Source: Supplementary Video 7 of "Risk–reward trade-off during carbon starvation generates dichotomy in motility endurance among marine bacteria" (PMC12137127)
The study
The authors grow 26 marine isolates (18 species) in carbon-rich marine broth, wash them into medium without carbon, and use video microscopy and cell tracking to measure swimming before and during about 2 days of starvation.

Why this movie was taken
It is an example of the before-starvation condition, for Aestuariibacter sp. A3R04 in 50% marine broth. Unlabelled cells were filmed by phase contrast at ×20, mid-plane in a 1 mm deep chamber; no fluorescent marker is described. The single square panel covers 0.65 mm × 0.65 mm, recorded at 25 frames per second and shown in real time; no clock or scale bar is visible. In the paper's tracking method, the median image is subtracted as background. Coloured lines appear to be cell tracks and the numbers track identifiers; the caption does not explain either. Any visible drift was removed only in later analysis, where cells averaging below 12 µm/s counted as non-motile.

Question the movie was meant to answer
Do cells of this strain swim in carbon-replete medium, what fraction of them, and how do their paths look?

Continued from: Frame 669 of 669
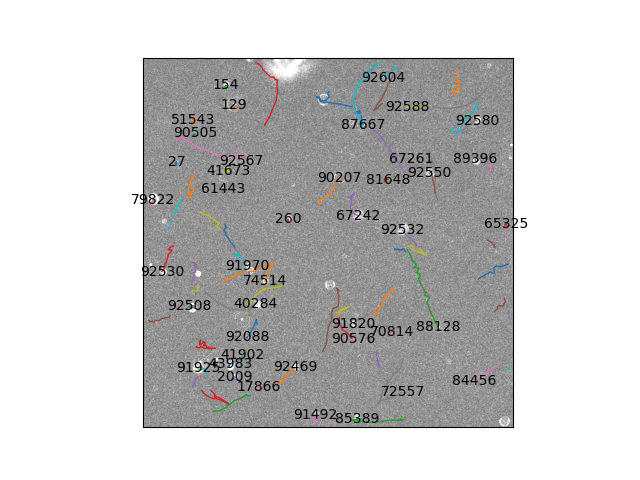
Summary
*Aestuariibacter* cells in carbon-rich broth swim fast and change direction often. Related marine bacteria do this with an ion-driven polar flagellum whose motor can reverse; the flagella are not resolved here. Many cells were already running by 3.4 s, and sustained runs of roughly 50–90 µm/s were still present at 26.7 s, with no visible decline.

Individual cells alternated between local shuttling and directed runs. Cell 29685 ran, zigzagged by 17.4 s and ran again by 18.6 s; renamed 66155, it shuttled at 21.1 s. Cell 44612 shuttled and then broke into a long arc by 17.4 s. Changed intervals between motor switches probably explain this. Sharp turns were usually followed quickly by fast swimming, as expected of reversals, some perhaps with flicks. One cell, 31112, stopped for about 3.7 s and then swam again.

A second group of cells or particles (such as 27, 129, 154 and 260) only drifted together, about 73–83 µm over the whole movie, or 3 µm/s. This persistent shared motion separates passive transport from swimming.

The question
The movie largely answers the question. It clearly shows that fed cells swim: runs far exceed Brownian motion and the shared drift from frame 85 to frame 669. Path shapes are also clear, though projected from three dimensions: gentle arcs, near-retracing reversals, sharp bends and local shuttling (frames 223, 437, 529 and 669). Some fine zigzags, as on cell 16, are localisation error on defocused cells, not reversals.

The motile fraction can only be estimated. At twelve moments, 38–55% of the identifiers that could be followed for a second moved faster than 12 µm/s after drift was removed (194 of 405 in all). The same measure gave about 3% in the paper's movie of starved *Vibrio lentus*, a population that had lost motility, so it does separate swimmers from drifters. Defocus and renaming can break one cell into many identifiers, passive objects may be cells or debris, and background subtraction, if applied, may hide immobile cells. With no starved comparison for this strain, the movie says nothing about its starvation response.

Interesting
1. Single cells change between shuttling and running within seconds (29685/66155; 44612 at 17.4 s). Fluctuating chemotaxis signalling could alter switching frequency. I am fairly sure of the change, unsure of its cause. Three-dimensional tracking of wild-type and *cheY* mutant cells in uniform medium would test this.

2. Cell 31112 stopped abruptly at 10.7 s, stayed in focus while drifting at about 4 µm/s, and swam off from 14.4 s, soon at about 55 µm/s. I am confident of the stop and restart, because nothing lay at that spot before or after. The cause is unknown: in *Rhodobacter sphaeroides* a chemotaxis protein locks the single motor during stops (PMC9198570), but a brief loss of ion-motive force or entanglement would look the same. Counting stops in many cells, with labelled flagella and with *cheY* mutants, would test these.

3. A sharp bend and a near-180° reversal followed each other in 26224 (10.0–11.2 s) and 68508 (21.9–23.6 s). This could be the run-reverse-flick cycle described in *Vibrio alginolyticus*, where one type of switch gives a turn near 180° and the other a broad range of angles (PMC4640873). Confidence is low: two cells, with projected angles. High-speed imaging of labelled flagella, plus turn-angle sequences from many cells, would test it.

4. Cell 67242 stayed slow, about 20–40 µm/s, from 19 s to the end, while others reached 60–90. It reversed like the others, but may have weaker propulsion or swim obliquely in depth. I am moderately sure it travelled slowly in the plane, but unsure why. Three-dimensional tracking followed by flagellar staining of slow cells could separate these.

